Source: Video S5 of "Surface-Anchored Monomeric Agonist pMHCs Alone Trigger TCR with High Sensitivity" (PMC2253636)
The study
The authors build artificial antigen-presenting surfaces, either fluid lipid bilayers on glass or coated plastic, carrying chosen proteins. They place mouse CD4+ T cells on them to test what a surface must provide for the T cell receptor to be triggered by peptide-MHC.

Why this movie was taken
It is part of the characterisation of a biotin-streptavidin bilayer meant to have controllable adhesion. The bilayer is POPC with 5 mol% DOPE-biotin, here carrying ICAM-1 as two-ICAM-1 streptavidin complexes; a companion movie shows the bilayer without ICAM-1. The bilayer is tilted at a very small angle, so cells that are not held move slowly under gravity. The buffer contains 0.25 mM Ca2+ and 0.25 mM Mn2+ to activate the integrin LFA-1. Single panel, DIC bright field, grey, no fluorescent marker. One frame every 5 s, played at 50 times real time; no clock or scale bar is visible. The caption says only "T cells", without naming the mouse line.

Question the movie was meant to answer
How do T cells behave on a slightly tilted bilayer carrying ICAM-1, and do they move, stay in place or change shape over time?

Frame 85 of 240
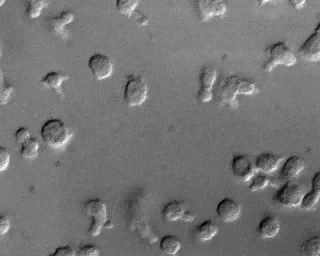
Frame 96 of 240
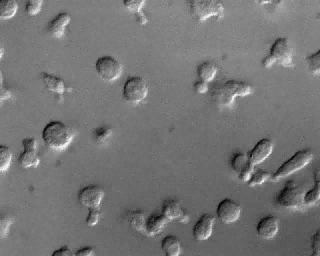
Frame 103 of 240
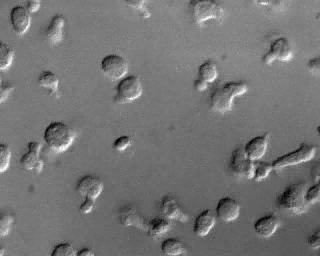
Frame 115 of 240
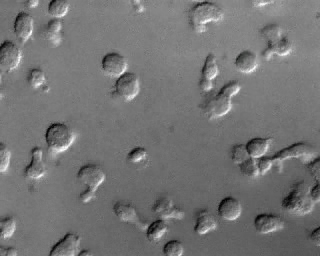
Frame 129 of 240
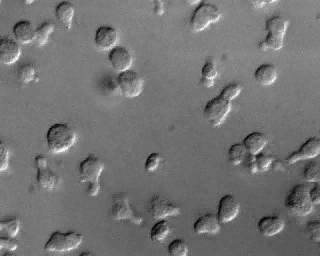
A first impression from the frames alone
Sustained directional migration across the creep direction with a trailing uropod-like tail. This cell leaves the level of the lower row and moves steadily away from it for about 3 min, covering roughly two to two and a half round-cell diameters by eye. Its tail trails toward the lower row for most of the run (clear in frames 96, 103, 115, 129 and 144). Round sliders in the same period move nearly at right angles to it. The path is slow enough to look static between adjacent notes, which treat the cell as held or locally reshaping. It suggests that fluid ICAM-1 with Mn2+ can support real traction and rear release in some cells.

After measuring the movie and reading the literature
One T cell crawls across the creep direction
On a fluid artificial membrane carrying the adhesion protein ICAM-1, one tailed T cell moved about two cell widths in three minutes with its tail following, most likely by crawling, while in one companion movie without ICAM-1 every tracked cell was carried downhill.

What cannot be tested comes first. Traction and rear release were not imaged, no movie lacks Mn2+ or uses immobile ICAM-1, there is one movie per condition, and the tilt may differ between them. So the reader's last sentence, that fluid ICAM-1 with Mn2+ supports traction and rear release 'in some cells', is narrowed to one cell and to its motion.

The motion is real. The cell is one continuous, mostly isolated object from frame 83 to 159, with a broad front above and a bulbed tail below. Background specks are still and a held round cell stays within 3 px. Over frames 86-160, about three minutes, its centre moves 56 px, 2.2 ordinary round-cell diameters. In the cleanly outlined part the tail end advances 38 px and the front 41 px, so it does not stretch around a fixed contact; the path there is nearly straight, ratio 0.92. Speed falls roughly threefold along the run, and late outlines were clipped by hand. Round cells slide right and slightly down, so the run is across and a little against the creep.

In the companion movie without ICAM-1 cells also reshape and carry tails, but 0 of 24 tracks travel upward, against 6 of 17 with ICAM-1. This comparison has limits. Drift there, 3.4 px per capture, is faster than the target's mean of 1.9, so it could hide an equally motile cell. With drift subtracted, residual motion reaches 1.73 px per capture (45 windows), which covers most of the upward windows of the ICAM-1 movie. Only the target's early window, 2.7, lies above it; its 22-capture mean also exceeds the largest of 15 twenty-capture residuals, 1.55. Adhesive crawling through LFA-1 remains the best reading, about 80%, but the ICAM-1 dependence of the motion is inferred.

The paper uses these movies to show adhesion. Figures 1, 5 and 7 do not show the crawling, though the Figure 7 model invokes active T cell movement.

The biology is expected. T cells crawl on ICAM-1 with a trailing uropod; they can migrate on mobile ICAM-1, though Jurkat cells needed chemokine and mouse CD4 cells on antigen bilayers a myosin knock-down; an actin-to-mobile-ICAM-1 clutch is documented. Up-slope crawling as something special rests on one cell and an uncertain slope. The modest value is that 'adhering' cells in this control can include at least one that travels.

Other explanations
1. Motility not needing ICAM-1 (weak non-specific grip or swimming): about 9%. For: S6 residual motion up to 1.73 px per capture. Against: the target's mean and peak exceed S6 residuals, it is not carried right like the S5 sliders, and the paper reports adhesion strongly dependent on ICAM-1. 
2. Passive creep or local eddy: about 4%. Against: direction opposite to S6 drift and across S5 sliders, with a nearby round cell stationary. 
3. Pulled or pushed by neighbours: about 4%. Against: separate on all sides for most of frames 95-139; an invisible tether is not excluded. 
4. Identity swap or fixed-contact reshaping: about 3%. Against; late contact lowers precision. 
Sub-question: tail steering ('wind vane') is not supported; sliders go right while the tail points down, and two other tailed cells go right and up-left (short tracks).

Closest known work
Nearest opened: PMC10651737 (review): T cells crawl on ICAM-1 through LFA-1, randomly without flow and upstream under flow, with adherent lamellipod and detached uropod. Same: ICAM-1 crawling with trailing tail. Differs: flow, not tilt; passages read do not concern fluid bilayers. 
PMC8538285 (opened): Jurkat cells on mobile ICAM-1 bilayers show little or no movement without CXCL12, persistent migration in its gradient. Same: migration on mobile ICAM-1. Differs: cell line, chemokine; its no-chemokine result goes against assuming that such crawling is automatic. 
PMC3421155 (opened): mouse AND CD4 T cells on ICAM-1 plus pMHC bilayers migrate after Myh9 knock-down, controls mostly stable. Differs: antigen, knock-down. 
PMC5725580 (opened): actin flow drags mobile ICAM-1 at about 40% of its speed, a clutch-like link. 
PMC2707003 (opened): NK cells on ICAM-1-coated slides. PMC2872981 (opened): protocol. PMC7049817 (opened): anti-CD3 synapses. PMC6527389: abstract only. 
From memory, not opened: Dustin and colleagues 1997, T cells migrating on ICAM-1 bilayers. 
Left as new: only that one cell does this in this tilted, Mn2+, antigen-free setting.

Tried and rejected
First automatic tracks merged with neighbours or jumped to other objects and were discarded (post-130 values of); remeasured in a check. 'bigRound' in a check caught a speck, and 'left tailed' in a check merges after about frame 144; not used beyond direction. Counting upward windows as evidence that ICAM-1 is needed was cut back: after drift subtraction most S5 upward windows lie within the S6 residual spread. Up-slope bias and stepwise tail release: not supported or not measurable. S7/S8 viewed only.

